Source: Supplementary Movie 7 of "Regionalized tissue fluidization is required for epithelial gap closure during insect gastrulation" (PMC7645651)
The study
The authors film living embryos of the red flour beetle Tribolium castaneum while the serosa, a non-dividing extraembryonic cell sheet, spreads over the egg. They use imaging, laser cuts and gene knock-down to study its mechanics. The rim of the sheet borders the embryonic tissue and later surrounds an opening called the serosa window. Earlier work saw actin resembling a cable along this rim.

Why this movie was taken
To probe the rim mechanically by cutting single cable-forming cell edges with a laser (cuts about 5 µm long). Embryos carry LifeAct-eGFP, which labels filamentous actin (white). The legend does not name the round bright bodies in the left panel. Three panels show different embryos: Stage 1 (left), Stage 3 (middle) and Stage 4 (right), on a scale running from cellular blastoderm (0) to window closure (5). Green and blue marks are tracks of the two severed ends, added in Fiji. Clock mm:ss, from 00:00 to 00:14; scale bar 10 µm.

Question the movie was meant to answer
How do the cell edges at the serosa rim respond to a laser cut, and does the response depend on stage?

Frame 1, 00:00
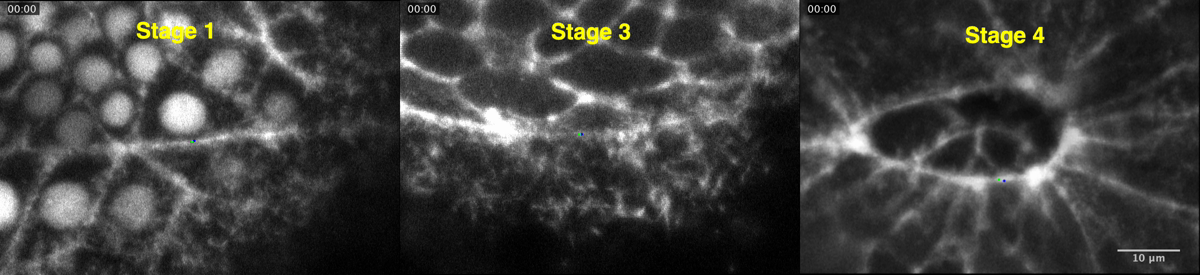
The serosa is a thin sheet of non-dividing cells that must spread over the whole egg, and its rim has to lengthen, then shrink, as the opening over the embryo closes. Myosin pulling on rim actin could tighten it like a purse string, but LifeAct-eGFP shows where filaments are, not whether they carry load. Cutting one edge tests that: if it is under tension, its ends spring apart, with an initial speed set by tension relative to local drag.

The rim appears intact in all three embryos, and the paired tracks still coincide at each target. At Stage 1, actin forms a fairly straight line among cells containing round bright bodies, probably nuclei holding unbound reporter. At Stage 3, a thicker, uneven actin band separates clearly outlined, compact cells, probably embryonic, from a mesh of short filaments, probably the cortex of broad, flattened serosa cells. At Stage 4, the window is only about 30 by 15 µm. Actin lines its margin and thickens at the corners, where radial actin-rich lines, probably serosa cell borders, converge, while small cells show inside. That arrangement suggests a rim being gathered inward, but only the recoil can show how strongly it pulls.

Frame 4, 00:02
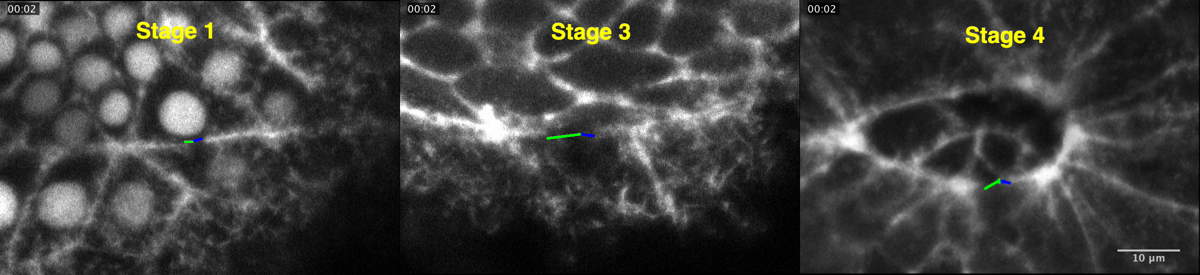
All three rims give way together within about a second, so each edge was carrying tension. The gaps between tracked ends are about 3, 7.5 and 4 µm at Stages 1, 3 and 4, assuming one scale for all panels, but a laser cut is itself about 5 µm long. The actin on either side is a cleaner guide to recoil: it parts by about 1 µm at Stage 1 and by a similar 2.5-3.5 µm at Stages 3 and 4. The wide Stage 3 gap therefore mostly shows where the edge was destroyed, at a thin stretch of its actin band.

At Stage 3 the bright actin node shifts away by only about 1 µm, while the serosal mesh beside the gap loses half its signal at once, partly perhaps to the laser. A straight actin line running from the rim into the serosa sharpens, starting just before the ends part. The cut alone cannot explain that; existing cortex or a cell border is probably moving into focus, then being drawn taut.

At Stage 4 one end moves outward as well as sideways, consistent with the serosa pulling radially. The window's far corner already shifts by nearly 1 µm, so the release spreads along the rim almost at once.

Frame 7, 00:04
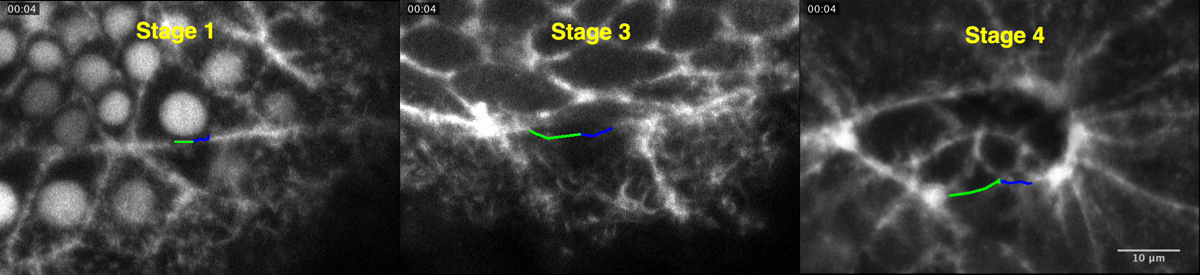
The rims at Stages 3 and 4 keep retracting, while the Stage 1 edge has nearly come to rest, so the older edges release much more stored tension or meet less resistance. The Stage 4 ends separate fastest, from about 4 to 13 µm, and catch up with Stage 3, which goes from 7.5 to about 13.5 µm. Actin flanking the cuts ranks them more clearly: it has parted by about 8-11 µm at Stage 4, 5 µm at Stage 3 and 1.5 µm at Stage 1.

At Stage 4 the separation slows as it goes, as expected of a stretched viscoelastic cable relaxing against drag. The actin knot beside the cut retracts outward and rounds up, and the rim behind it shortens and straightens. On the serosal side, a patch of cortex next to the cut darkens and widens as the ends part, while serosa farther away keeps its signal. The cut cell's cortex is probably thinning or tearing open, since bleaching by the pulse alone should not keep growing. The small cells inside move under 1 µm, suggesting the rim slides over them. Myosin may add active shortening, but LifeAct cannot show that.

At Stage 3 some serosal filaments curl, probably slackened cortex. Most embryonic cells keep their shape, but the one touching the cut loses its rim-side outline.

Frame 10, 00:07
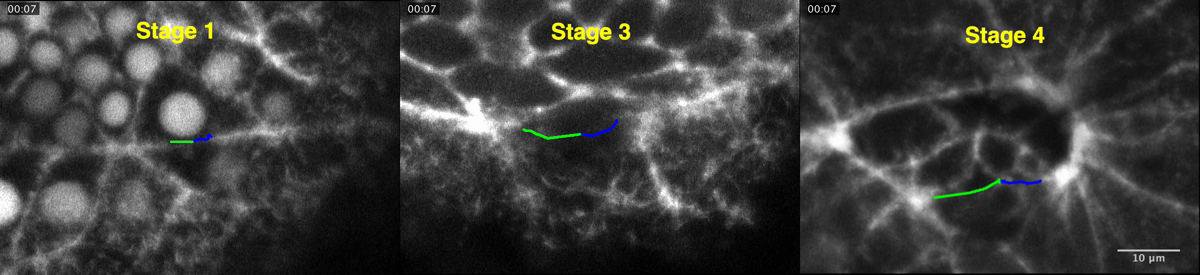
The rims are now in the slow phase of relaxation: most of the stored tension has gone, and drag and the surrounding tissue limit what remains. Stage 4 still opens most, from about 13 to 17 µm, at under half its earlier rate, and it overtakes Stage 3, which creeps from 13.5 to 15 µm. At Stage 1 the tracked ends gain about 1 µm, but the actin on either side no longer parts, so that edge is essentially at rest.

At Stage 4 the retracting actin knot keeps moving along and outward, while the embryonic cells inside hardly shift. The far corners of the window move less, so the release fades with distance. The dark patch in the adjacent serosa now has a rounded, well-defined outer edge about 9 µm from the original rim, as if the cut cell or the sheet itself has opened there. Serosa cells attached around the rim probably keep pulling the loosened ends apart.

At Stage 3 one severed end stops retreating sideways and turns toward the embryonic cells. The embryonic cells drift the same way by about 1 µm, so movement of the whole tissue accounts for most of this turn. The upper part of the actin line beside it becomes more diffuse, which could mean slackening cortex or a shift in focus. No new cable bridges either gap, so repair is not yet visible.

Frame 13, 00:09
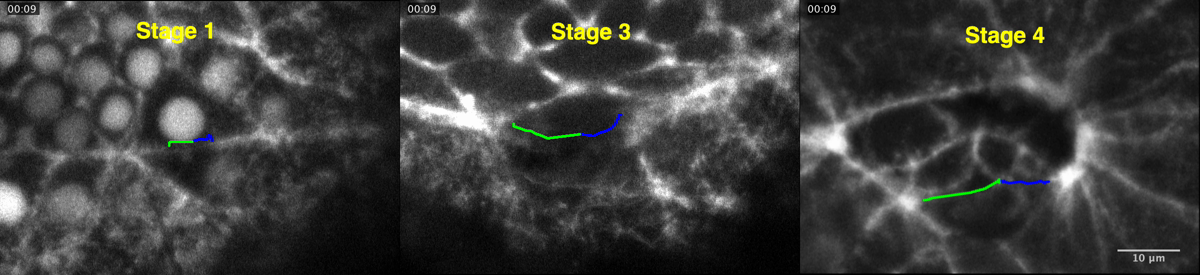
Only the Stage 4 rim is still clearly recoiling. Its ends go from about 17.5 to 20.5 µm and the actin knots beside them part by another 2 µm, so the pull on this edge is weakening but not spent. A severed elastic edge alone should soon plateau, so surrounding tissue, probably serosa cells pulling on the freed ends, may keep loading it. Slow viscous flow of the cortex or myosin contraction could add to this.

Most of the Stage 4 movement comes from the retracting knot on the outward-moving side. The opposite knot moves about half as much and the embryonic cells inside barely shift, so the serosal edge still slides over them.

At Stage 3 the tracked gap grows from about 15 to 18 µm, but the actin on either side of it parts by no more than 0.3 µm, so recoil of the rim as a whole is nearly over. The extra opening lies between the tracked ends and that flanking actin, where the short rim remnants are probably still shortening or becoming too diffuse to follow. Embryonic cells, rim and serosal mesh all shift together by about 1-2 µm, which is movement of the tissue or whole embryo. Stage 1 stays near 7 µm, and no gap shows a new actin bridge.

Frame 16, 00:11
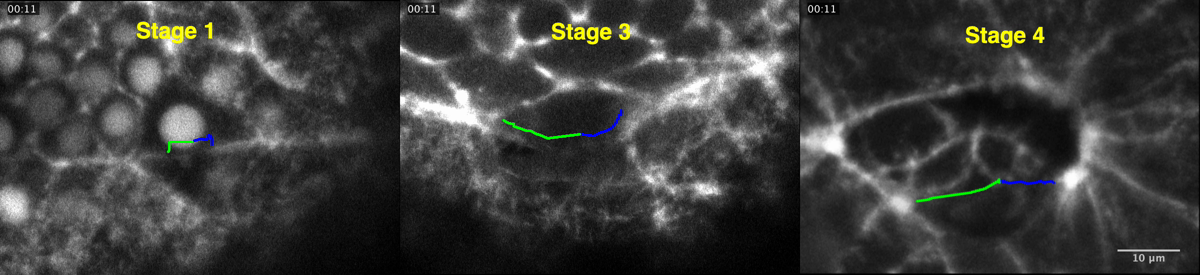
The Stage 4 rim is still relaxing but slowing. Its ends separate from about 20.5 to 22.5 µm, 2 µm against about 3 µm over the previous interval, and the actin knots beside them part by about 1.6 µm against 2.1 µm. The knot that has retracted farthest still contributes about twice as much as the opposite one. The far corners shift by about 0.5-0.7 µm and the embryonic cells less. That fits a fading pull from the attached serosa against drag.

At Stage 3 the gap grows from about 18 to 19.5 µm, but the flanking actin no longer separates and the whole tissue is sliding by 1-2.5 µm. One severed end travels with the embryonic cells, whereas the other stays put as its neighbours move toward it. The rim segment behind this second end is therefore probably still shortening, though its diffuse edge makes tracking uncertain. In the adjacent serosa, branching actin lines become clearer, probably cell borders drawn taut or entering focus.

At Stage 1 the gap stays near 7-7.5 µm; its ends drift together with the neighbouring nuclei, so this is tissue movement rather than recoil. No actin bridge has formed in any embryo.

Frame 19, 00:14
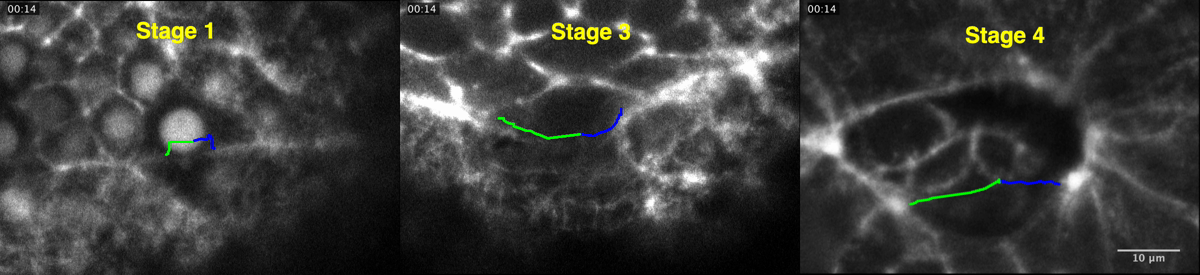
The Stage 4 rim is still opening slowly as the recording nears its end, so its full release is not captured. Its tracked ends go from about 22.5 to 25 µm apart, but the actin knots behind them part by only about 1.2 µm, less than in the last interval, so the edge continues to slow and part of the tracked gain is probably uncertainty at diffuse ends. The uncut side now yields too: one far corner and the upper margin each move outward by about 0.7 µm. The window may be widening all round under the serosa's pull, though a change of focus could contribute. The embryonic cells inside barely shift.

At Stage 3 the gap adds about 1 µm, to 20.5 µm, with no further parting of the flanking actin. The adjacent serosa slides about 2 µm toward the cut, and its outer part moves closer to the rim. The embryonic cells slide the same way by about 1.4 µm, so whole-embryo movement on the curved egg explains most of this, and serosal shortening at most the remainder.

Stage 1 ends near 8 µm, a change close to tracking error. The larger release at Stages 3 and 4 suggests that rim tension rises as the serosa spreads, although these are single embryos and drag may differ. No actin bridge has appeared; in fly embryos myosin at small wounds peaks only about 90 seconds after wounding (PMC6302072), so repair is not expected yet.

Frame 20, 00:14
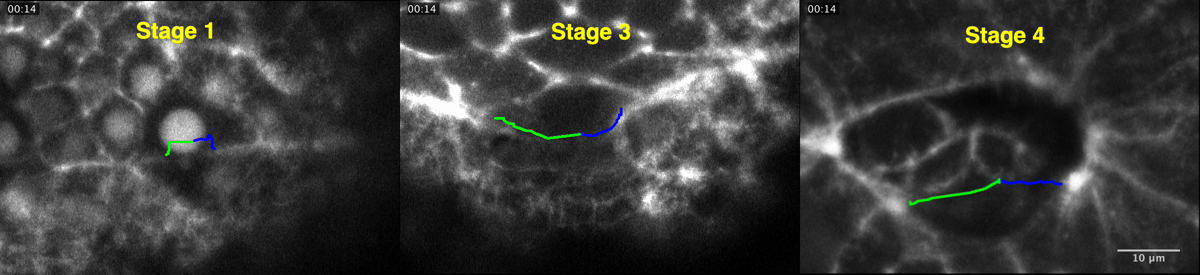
The rims barely change over this last fraction of a second, so Stage 4 remains in the slow tail of its release without clearly stopping. The Stage 3 and Stage 4 ends each part by only about 0.3 µm, to roughly 21 and 25 µm, within tracking error, and Stage 1 stays put. The knots and far corners of the Stage 4 window also part by about 0.3 µm each, the same slow pace as just before, while the embryonic cells hold their positions, so the loosened rim is probably still creeping over them.

At Stage 3, the embryonic cells, rim actin and serosa beside the cut all shift the same way by about 0.3-0.7 µm. This common direction favours whole-tissue or embryo movement, although serosal actin farther from the rim moves slightly more, so some contraction remains possible. The diffuse mesh changes in detail, perhaps with focus, and no actin bridge spans any gap.

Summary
The serosa spreads over the egg as a thin sheet, and its actin-lined rim must finally shrink around the window. A cut tests whether that rim carries load. At 00:00 all three rims are intact; between 00:01 and 00:02 all part together, showing tension in every edge. The tracked gaps include the roughly 5 µm cut itself and end near 8, 21 and 25 µm at Stages 1, 3 and 4. Actin flanking the cuts shows the recoil better. At Stage 1 it parts by about 1.5 µm and stops by 00:04. At Stage 3 it parts by about 5 µm by 00:04 and levels off near 6 µm by 00:07 to 00:09; later opening comes from diffuse ends in a drifting tissue. At Stage 4 it parts by 8-11 µm by 00:04 and 16-20 µm by the end, always slowing. There the actin knot retracts along and outward, while the embryonic cells inside move about 1 µm. The fast-then-slow course fits a viscoelastic actomyosin cortex, at Stage 4 probably still loaded by attached serosa. No actin bridge forms by 00:14. Distances assume one scale for all panels.

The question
The severed edges spring apart at every stage, and the flanking actin recoils most at Stage 4, less at Stage 3 and least at Stage 1. Frames 00:00 to 00:04 show this best; later frames show Stage 4 still creeping after the others have nearly stopped. In the first interval after the cut Stages 3 and 4 recoil similarly, so their difference lies more in how long the release continues. The movie answers the question partly. It shows tension and a stage difference in these examples, consistent with rim tension rising as the serosa spreads. One embryo per stage cannot establish a trend, and drag may differ. LifeAct does not show whether myosin generates the tension, although the study's myosin-reporter movie (Movie 8) shows myosin unevenly concentrated along the Stage 4 rim.

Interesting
First, the serosa beside the Stage 4 cut darkens from 00:02 and forms a rounded patch with a clear outer edge by 00:07. The patch widens with the retreating ends while its outer edge stays about 9 µm from the original rim. The cut cell's cortex may thin, or the sheet may open and expose deeper tissue. I am confident of the patch, less of its cause; bleaching by the pulse alone should not keep growing, but focus could contribute. Depth-resolved imaging with a membrane marker would tell.

Second, embryonic cells inside the Stage 4 window hardly follow the retracting rim, suggesting weak coupling that would let the serosa slide over them. I am fairly confident of the movement, but not of the coupling. Two-colour, depth-resolved imaging during cuts could test it.

Third, actin in the Stage 3 serosa rearranges within seconds: filaments curl near the gap by 00:04 and lines sharpen nearby. One line begins to sharpen just before the rim parts, and the tissue drifts throughout, so focus or embryo movement is a serious alternative to released cortex tightening. Fast volumetric imaging with a myosin reporter, with and without myosin inhibition and with uncut controls, could separate recoil, contraction and focus.

